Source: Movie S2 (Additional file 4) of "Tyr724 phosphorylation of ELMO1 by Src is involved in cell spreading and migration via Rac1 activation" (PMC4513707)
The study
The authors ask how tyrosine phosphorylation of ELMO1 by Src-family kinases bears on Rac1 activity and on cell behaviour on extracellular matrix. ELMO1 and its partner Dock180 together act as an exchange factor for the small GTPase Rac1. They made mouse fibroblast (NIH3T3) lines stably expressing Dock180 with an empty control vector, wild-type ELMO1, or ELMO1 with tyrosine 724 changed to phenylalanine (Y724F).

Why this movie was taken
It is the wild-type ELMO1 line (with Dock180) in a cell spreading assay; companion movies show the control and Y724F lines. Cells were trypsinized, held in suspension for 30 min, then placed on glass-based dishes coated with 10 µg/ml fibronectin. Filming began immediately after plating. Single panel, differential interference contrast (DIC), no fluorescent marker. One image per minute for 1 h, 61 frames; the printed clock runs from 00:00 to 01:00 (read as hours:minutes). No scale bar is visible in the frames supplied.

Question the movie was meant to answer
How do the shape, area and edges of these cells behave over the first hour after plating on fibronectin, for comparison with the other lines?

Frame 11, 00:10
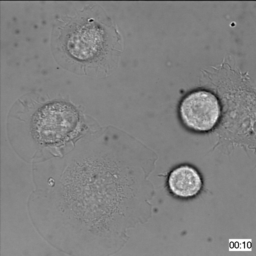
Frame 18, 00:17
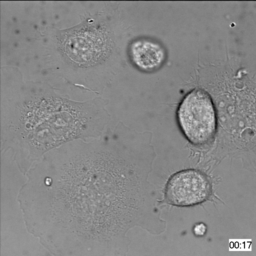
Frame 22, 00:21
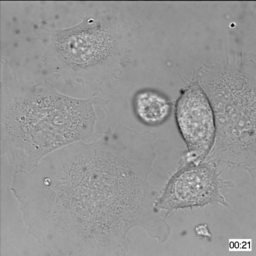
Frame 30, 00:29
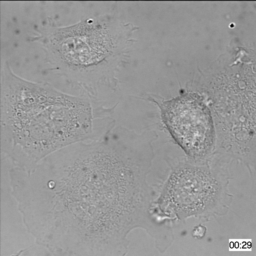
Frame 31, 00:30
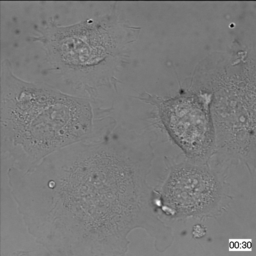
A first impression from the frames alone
A refractile body left near a collapsing ruffle travels outward while the cell expands, then reverses and creeps inward for the rest of the hour. Seen: a small bright body appears at the largest cell's left rim around 00:08, where the thick early ruffle is dispersing. It shifts slightly outward until about 00:18-00:22, pauses, then moves steadily toward the cell centre. The inward run is roughly a third of a starting cell diameter by 00:58. Debris fixed on the glass barely moves and drifts slightly the other way, so this is not stage drift. The notes do not mention it. Established: particles or receptors coupled to actin ride rearward on fibroblast lamellae, and macropinosomes move centripetally. Inference: it is either a dorsal particle or an internal vesicle carried by the cytoplasm. If so, it is an accidental tracer, and the reversal roughly coincides with the end of rapid area gain, as if net lamella extension gave way to net centripetal flow.

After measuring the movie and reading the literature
Stray particle drifts outward, then creeps inward
One speck of debris that landed on one flattening fibroblast drifted slightly outward for about ten minutes, then reversed and crept toward the cell centre for the rest of the hour, turning a few minutes before the cell edge beside it stopped advancing, a single accidental example of the inward flow already described in spreading cells.

The observation holds, but the link to the end of spreading is weaker than proposed. It rests on one body in one of six cells, and neither of two companion movies repeats it.

A small refractile body moves out and then in across the left lamella of the largest wild-type ELMO1 cell. Tracked in every frame from 11 to 61 and corrected with a particle on the glass, it goes 4 px outward by frame 20, pauses, and moves 17.6 px inward by frame 59, 0.36 of the cell's starting diameter. The turn is at frame 20.5 (19.5-21.5), or 22 with a second tracker. Glass particles drift less than 2 px in x, the other way. Most dark specks are dirt in the optics, seen at the same pixels in all three movies, so they cannot serve as drift markers.

The ruffle probably did not make it. At frame 8 it is a blurred blob outside the rim that then sharpens, as another piece of debris does when it settles on bare glass. It most likely landed, then stuck or was engulfed. Which of these is untested.

The reader linked the reversal to the end of area gain. Area cannot be measured because the cell leaves the field, so I timed the left edge row by row. This went against a simple link. At the body's own rows the edge kept advancing for 4 to 7 minutes after the turn, gaining another 5 to 12 px; further down it had stopped up to 7 minutes earlier. Only 2 of 10 rows clearly fit. What does hold is that from frame 30 the edge beside the body is still while the body moves in, so the run is not edge retraction.

The left endoplasm moves the same way but a third as far, turning about 6 minutes later. Its high correlation with the body mostly reflects shared slow trends and falls to 0.47 without them; the right side shows no matching inward run, though it tracked poorly.

With an assumed suspended-cell width of 15-18 um, the inward speed is near 0.16 um/min, within the wide range known for slow lamellum flow in spreading cells (PMC2535565) and far below bead transport on 3T3 lamellipodia (PMC5299216). A change from a low-force fast phase to a high-force late phase is known (PMC2581916). Actin or myosin as driver is inference: no label, no drug.

The control movie's pair of refractile bodies moves outward; Y724F has no tracer. Nothing can be said about ELMO1 genotype. The paper passages I read do not mention the body, though it is visible unmarked in Fig. 5B. This is a modest single case of known centripetal flow.

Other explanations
1) The body is internal and is simply dragged as the endoplasm retracts, no separate lamellar flow. For: same direction, raw r 0.985. Against: endoplasm goes about a third as far, turns about 6 min later, and the correlation falls to about 0.47 once slow trends are removed. About 0.25; overlaps with the best explanation.
2) Macropinosome or vesicle from the ruffle. For: appears at the ruffle. Against: seen out of focus outside the rim at f8, as debris landing on glass is. About 0.1.
3) Stage drift, focus change, random drift. Against: two glass particles move the other way in x by less than 2 px; directed MSD; two trackers agree. Below 0.02. Focus changes explain its changing look.
4) Whole left edge retracting. Against: edge at rows 178-198 still from f30. Below 0.03.
5) Debris pinned to glass. Against: 17.6 px travel. Below 0.02.

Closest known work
Nearest: PMC2535565 (opened, passages). Label-free phase contrast of spreading fibroblasts and melanoma cells: retrograde flow, fast in the lamellipodium, slow in the lamellum. Same: centripetal motion at a compatible speed in spreading cells. Left as new: only an accidental particle followed through an outward-to-inward turn, once.
PMC2581916 (opened, passages): fast phase with little force and slow retrograde flow, then an abrupt change to a late phase with rapid rise in force. Same: a phase change that would predict a turn. Differs: no surface particle.
PMC5299216 (opened, passages): beads on Swiss 3T3 lamellipodia go rearward at 46.6 nm/s, the same as actin. Same: particle transport. Differs: roughly 15-20 times faster (given my assumed scale), no outward leg.
PMC6310885 (opened, keyword passages): fast then slow spreading; no particle or endoplasm tracking found.
PMC2797395: seen in search only.

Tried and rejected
- My earlier statement that the turn coincides with the nearby edge stalling: withdrawn; only 2 of 10 edge rows clearly fit and the body's own rows stall later.
- First tracker locked onto optical dirt; discarded.
- Dark specks as drift markers: rejected as optical dirt.
- Whole-cell area: cell leaves the field; local edge used instead.
- Edge rows 174-178 (trace jumps to dirt), 198-202 (CI 14-49.5) and 206-210: unreliable.
- Granule matching beside the body: mostly 0.2-0.5 correlation, integer shifts 0-1 px per 4 min, less than the body's own 1-2; too weak for a flow speed and gives no support for shared speed.
- Right endoplasm: no matching inward run, low correlation.
- Control pair as a repeat: moves outward.

